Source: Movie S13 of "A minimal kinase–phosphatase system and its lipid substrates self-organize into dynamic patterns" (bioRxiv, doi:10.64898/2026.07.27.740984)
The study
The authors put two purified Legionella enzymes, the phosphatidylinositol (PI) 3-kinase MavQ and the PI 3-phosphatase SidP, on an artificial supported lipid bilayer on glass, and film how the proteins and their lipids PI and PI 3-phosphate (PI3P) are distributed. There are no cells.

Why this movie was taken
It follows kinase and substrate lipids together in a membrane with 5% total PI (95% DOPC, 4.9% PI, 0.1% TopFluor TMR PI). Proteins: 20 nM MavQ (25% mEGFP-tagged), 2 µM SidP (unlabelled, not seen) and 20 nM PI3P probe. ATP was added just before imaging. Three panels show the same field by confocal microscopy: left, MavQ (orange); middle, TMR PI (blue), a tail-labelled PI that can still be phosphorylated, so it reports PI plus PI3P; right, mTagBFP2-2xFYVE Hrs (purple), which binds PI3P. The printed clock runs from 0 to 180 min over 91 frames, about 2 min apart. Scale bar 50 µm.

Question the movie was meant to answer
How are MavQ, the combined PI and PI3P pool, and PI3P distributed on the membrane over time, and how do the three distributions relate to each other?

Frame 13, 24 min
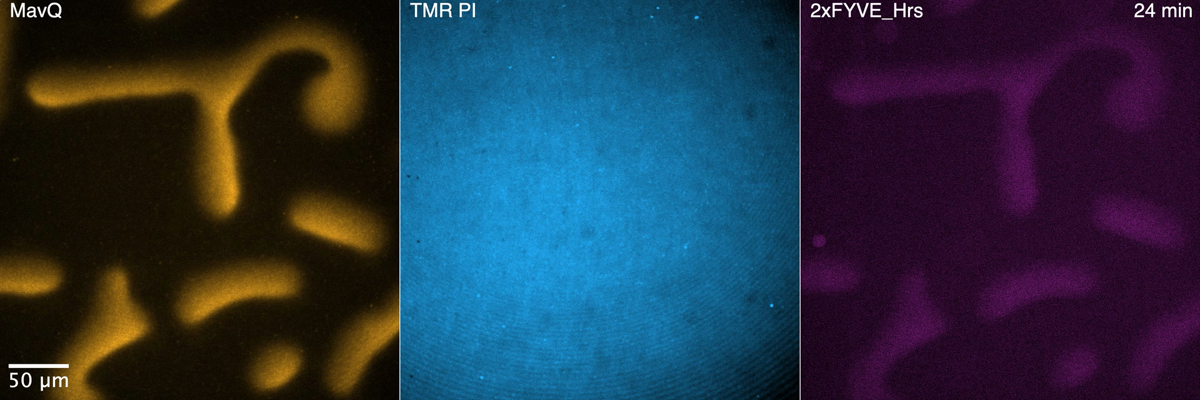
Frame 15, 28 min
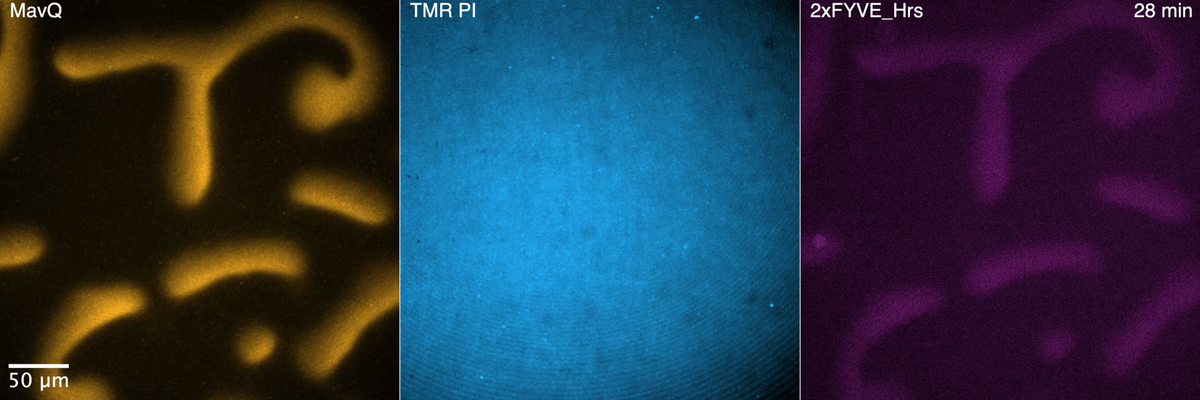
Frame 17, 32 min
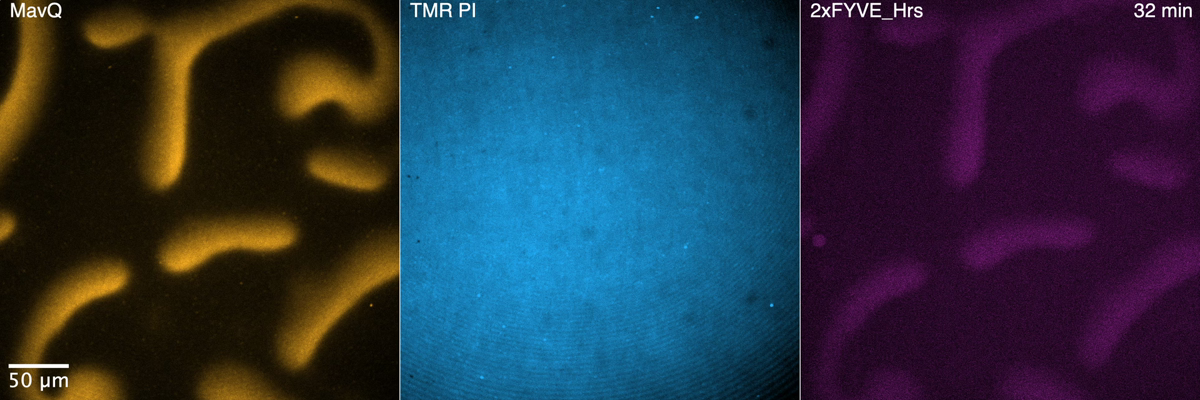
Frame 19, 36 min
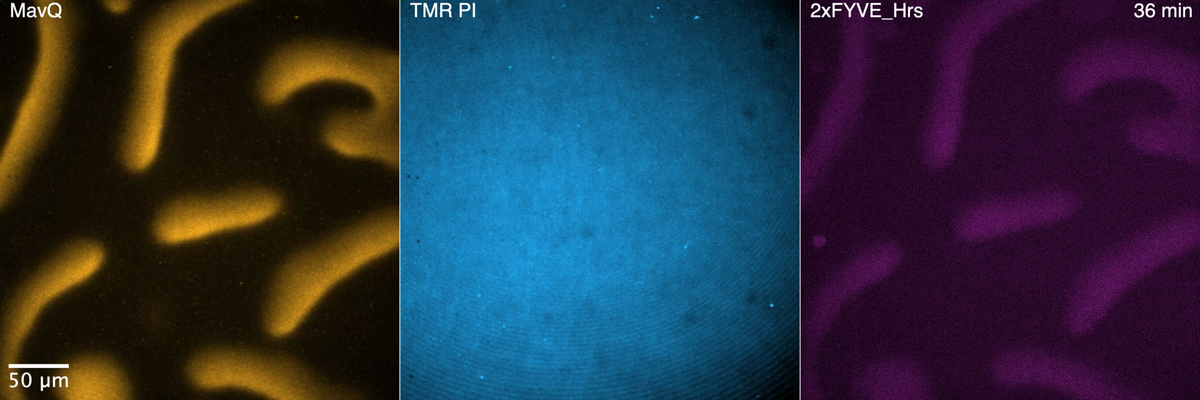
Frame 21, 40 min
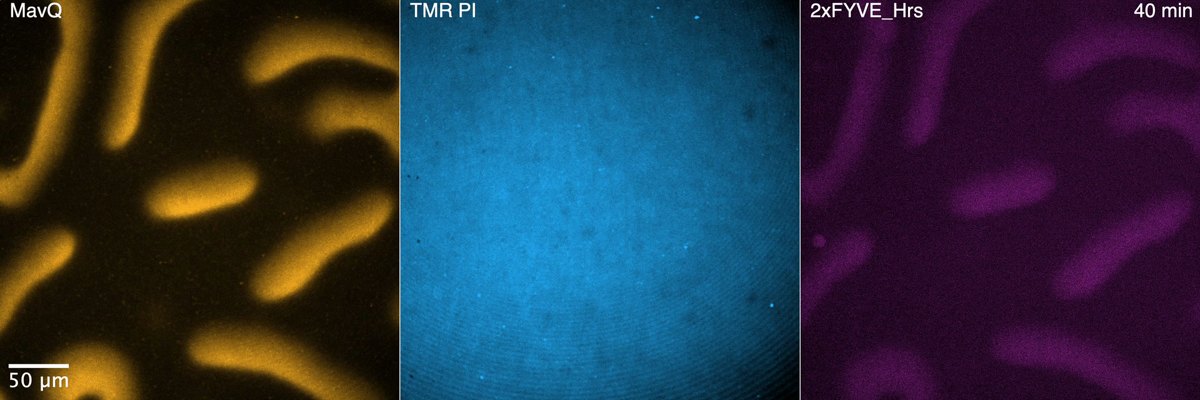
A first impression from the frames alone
The combined PI+PI3P pool is a faint negative of the kinase pattern. TMR PI looks uniform by eye. With the fixed illumination gradient divided out, my notes record a dip of about 1–2.5% under MavQ, deepest near the dense rear, and about 1% more signal inside the late pockets. A tail-labelled PI should not change when PI and PI3P interconvert, and if PI3P binding by MavQ and FYVE retained lipid the signal should rise. A dip that moves with the waves and reverses when MavQ clears suggests that bound protein displaces lipid or changes the dye. Companion movies cited in the summary (a similar dip for labelled PC, enrichment at 1% PI) favour non-specific crowding competing with specific retention. The size is small enough that quenching or spectral cross-talk correction could matter.

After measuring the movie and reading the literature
Labelled lipid dips slightly under kinase waves
The fluorescent lipid that reports PI plus PI3P is slightly dimmer (about 1-2% on the movie's display scale) wherever the kinase is dense, and the preprint already shows this and attributes it to weak, non-specific exclusion of membrane lipids.

First, what could not be settled: no lifetime, untagged-kinase or raw-intensity data are available, and in this movie the one timing test favours an instantaneous dip over diffusing lipid (0.534 vs 0.487). The cause in S13 is therefore inferred from the companion movies.

What is seen: when MavQ gathers into travelling domains on a 5% PI bilayer, the labelled lipid that reports PI plus PI3P is slightly dimmer beneath it. After removal of fixed illumination and slow gradients, 86 of 86 frames show a negative relation (mean r -0.54 early to -0.28 late, null SD about 0.05), worth 1.4-1.7% per 100 MavQ grey levels. Flipped or time-reversed kinase maps give about zero. The dip is deepest inside the dense rear, -1.3% against -0.7% at the front. Late pockets are brighter by 0.7-1.6% at frames 83-86 but only 0.25-0.4% in the last five frames. All are display percentages; a hidden black offset could roughly halve them (weak).

Five of five companion movies fit lipid exclusion. The dip is present without the PI3P probe (S12), for PC (S14, S18) and for PE with a different dye (S15), and becomes enrichment when PI falls to 1% (S17). Reversal with the same dye pair makes quenching or over-corrected cross-talk poor general explanations; bleed-through has the wrong sign. A conserved-lipid model with diffusion near 3 um2/s wins clearly in 3 of 6 movies (S14, S17, S18), slightly in S12, not in S15, and loses in S13. A simple delay does as well in S17. So physical displacement is likely but not shown, and a dye contribution in S13 is not excluded.

The paper already reports this. It says TMR PI is weakly excluded from MavQ-dense regions while the PI3P probe is enriched, cites this movie and shows it in Fig. S6A; Fig. 3C-H gives the PC and PE controls and the 1% reversal. It attributes the effect to steric repulsion or diffusiophoresis. The nearest independent paper opened, Ramm 2018, shows negative-image behaviour of membrane-bound proteins under MinDE waves. The printed model moves lipids only up the MavQ gradient and shows PI+PI3P enriched in domains, which matches the 1% and not the 5% experiment.

What is added is an approximate size and a rough timing: PC dips and 1% PI enrichment trail the kinase, while the 5% PI dip leads in only 1 of 2 movies. With one movie per condition at 2-minute sampling I would not build on it. Verdict: a real effect, already in the source paper, of low interest as a finding.

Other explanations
Dye quenching or environment change by bound protein: about 15%. For: S13 fits an instantaneous dip; no lifetime or untagged-MavQ control in the passages read. Against: TMR and ATTO 647N both dip, the same TMR-PI rises at 1% PI, and a finite lag appears in S14, S17 and S18.

Over-subtracted spectral cross-talk or another additive effect: about 5%. For: the dip in grey levels is nearly constant across illumination, though equal vignetting of both channels would do the same. Against: it would have to occur for ATTO 647N and to reverse for the same TMR/EGFP pair at 1% PI. No cross-talk correction turned up in the Methods passages searched.

EGFP bleed-through: about 1%; wrong sign.

Illumination gradient, drift or compression: below 1%; flipped and time-reversed nulls are near zero.

FYVE probe as the necessary cause: rejected by 1 of 1 probe-free PI 5% movie opened (S12), and by S14, S15 and S18.

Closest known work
Nearest: the source preprint itself (10.64898/2026.07.27.740984, listed as PMC13483921; opened by DOI). Same movie, same finding, same main explanation. Left as new: only an approximate amplitude and a rough timing.

Nearest independent paper opened: PMC6158289 (Ramm 2018). MinDE waves anticorrelate with unrelated peripheral proteins and lipid-anchored streptavidin by a non-specific mechanism. Same kind of negative image; differs in proteins and in that the passages read concern membrane-bound proteins and anchored cargo rather than plain lipids.

PMC6803595 (MinCDE review; opened) cites Shih 2019 on active transport of membrane components by Min waves. Shih 2019 and Ramm 2021, both cited by the source for this phenomenon, were not found by my searches and not read.

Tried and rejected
A first pass with only the time mean divided out was contaminated by slow drift of the illumination gradient, so a per-frame surface was removed. Halo and front/rear profiles were not taken as proof of lipid pile-up, since time-mean subtraction can make such a halo and MavQ was not passed through the same edge analysis. Separating MavQ from FYVE as the driver failed: they correlate at 0.94. One diffusive model for all movies failed for S13. Blur and power-law dose did not improve the S13 fit. Dip depth was not compared between movies because MavQ grey scales differ. The black-level estimate had usable pairs only in S13 (7) and S12 (1, opposite sign, -290), so it is weak.

